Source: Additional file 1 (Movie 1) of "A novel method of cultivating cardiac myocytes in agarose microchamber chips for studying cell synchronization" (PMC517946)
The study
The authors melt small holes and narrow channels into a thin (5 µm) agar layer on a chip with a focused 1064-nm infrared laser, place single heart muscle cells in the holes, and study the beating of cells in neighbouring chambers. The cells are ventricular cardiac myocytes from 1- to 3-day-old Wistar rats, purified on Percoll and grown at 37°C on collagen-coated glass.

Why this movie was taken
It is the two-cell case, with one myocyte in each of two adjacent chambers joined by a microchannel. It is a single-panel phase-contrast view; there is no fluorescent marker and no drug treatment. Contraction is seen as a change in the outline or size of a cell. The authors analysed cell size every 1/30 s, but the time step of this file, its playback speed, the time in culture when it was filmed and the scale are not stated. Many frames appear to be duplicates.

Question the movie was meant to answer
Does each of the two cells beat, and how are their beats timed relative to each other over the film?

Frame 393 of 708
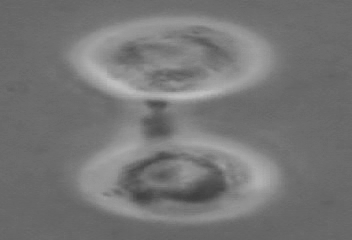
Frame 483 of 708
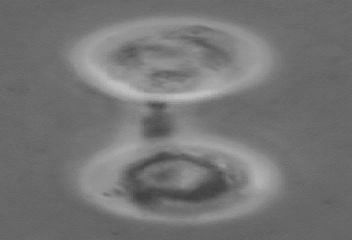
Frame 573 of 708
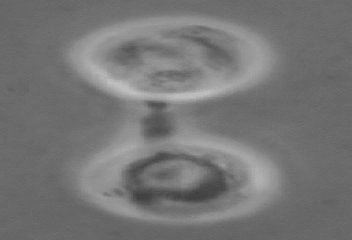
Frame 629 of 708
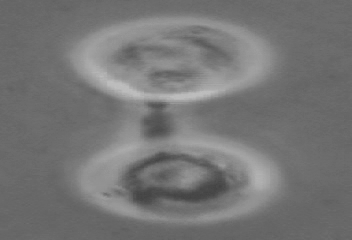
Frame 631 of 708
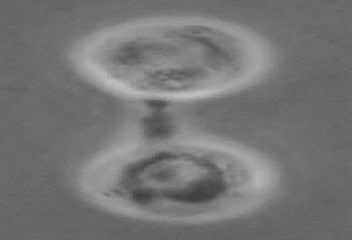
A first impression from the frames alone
Separate beating switches to one-for-one beating within a single beat interval. Seen: the compact cell still beats alone near frame 380. From about 393 all 14 beats are shared, with no later solitary beat and onsets within about 1.3 file frames. Before this, eight partner beats passed during the compact cell's silence without an answer. Established: gap-junction current can drive a neighbour once it exceeds a threshold. Inference: coupling strength or cell excitability crossed a critical value during filming, so the movie may catch the transition itself. A cut in the file near this point is the main non-biological alternative.

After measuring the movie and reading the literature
Two heart cells abruptly start beating together
Two heart cells joined by a narrow channel beat separately for just over half the film, then shared all 14 beats until its end, which is the event the authors filmed, plotted and marked with an arrow.

The mechanism cannot be tested here: there is no voltage, calcium, dye or blocker record, and this is one pair of cells with one transition. What can be tested is the timing, and the first reader had it right.

Two neonatal rat heart cells sit in neighbouring agar chambers joined by a channel. I tracked each against its own contraction template. The lower, compact cell beat alone at frame 380. Its next beat, at 392.6, coincided with the upper cell's at 392.7, and from then 14 of 14 beats were shared, 13 of them complete. Mean lag was 0.44 frames, below the 2-frame sampling. Earlier, 8 of 8 upper beats passed during the lower cell's silence without an answer. Two of 6 early lower beats did fall near an upper beat, which is what chance gives; the later agreement never arose in 20,000 shuffles. Neither cell's apparent beat is a tug from the other.

The main worry was a cut in the file. My first check, background texture, turned out weak: it caught only 5-25% of artificial cuts. Better evidence is that a brightness flicker keeps its phase across the transition, and that the authors' continuous trace shows the same beats, including the solitary one.

In the one other movie, two pairs of cells share 0 of 6 beats before frame 190 and 23 of 23 after, despite slight background leakage in those unregistered traces.

An abrupt change in whether beats pass between cells is seen. That junctional conductance crossed a critical value is inferred. The lower cell resumed beating at 345 and 380, just before locking, so its own excitability may have changed instead; channel contents move when it beats, so a mechanical contribution is possible; one early failure may be refractoriness. Which cell leads is unresolved.

None of this is new. The text says Movie 1 shows the process of synchronisation, that one cell first stopped and then followed the other, and that synchrony held afterwards. Figure 1C plots both cells, brackets the movie and puts an arrow at about frame 390, against a measured 392. Figure 1E does the same for movie 2. A later paper from the group restates the 90-minute synchronisation, and a model treats paired cells.

What is left is small: lag values, a count of unanswered beats, and a two-event hint of slow conduction before locking that chance explains. The observation is real and the event is the source paper's own result. Score low.

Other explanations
1. Edit or time jump at 380-393: against it, smooth flicker phase and matching beats in the longer plotted trace, including the solitary one just before the arrow. The texture test has little power. About 3%.
2. Chance coincidences: 0 of 20,000 shuffles. Below 1%.
3. Changed excitability of the lower cell at constant coupling: it goes from silent to beating at 345 and 380, just before locking. Cannot be separated from stronger coupling. About 20-25%.
4. Mechanical triggering: channel contents move when the lower cell beats (3.0 against 0.33 at rest) and much less with upper-only beats (1.07), so a physical link is possible. About 10% as main cause.
5. Passive pulling mistaken for a beat: lower-cell signal at 10 of 12 upper-only beats is within 0.06 of zero or below it by no more than that; own beats give about 1.1. The upper cell shows -0.09, -0.06, -0.81 and -0.75 at the four lower-only beats; the two large negatives follow an upper beat by 11-15 frames and are its relaxation, opposite in sign to a beat. Likewise the lower cell's -0.96 at 144 follows its own beat at 134. The plain difference images had looked less clean (upper 2.33 against 1.34 at rest). Under 1%.

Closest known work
Nearest: PMC517946 (opened in full), the source; same event, plotted and marked. Left over: lag values, the count of unanswered beats, and the reader's threshold wording, which is untested.
PMC1164432 (opened at passages): same group; two cells synchronise 90 min after contact; then studies interval stability and network size.
PMC5684290 (opened at passages): model reproducing Kojima 2006 pairs; the pair follows the more stable cell; cites a model in which time to synchrony depends on cell-to-cell conductance. Differs: no filmed transition.
PMC8178324 (opened at passages): joined clusters synchronise and recover on separation. Differs: clusters.
PMC3123623 (search abstract only): two networks joined by fibroblasts.

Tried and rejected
First registration script failed on a library argument, redone. Background texture as a splice test: dropped as evidence after synthetic cuts showed 5-25% detection. Chance coincidence: rejected after 386, not before. Lag against preceding interval: rho -0.21, p = 0.52. Leader identification: below sampling. Passive tug: rejected. Looked for other data files: none. Searches for a filmed threshold in new cardiac pairs gave only general or modelling work.

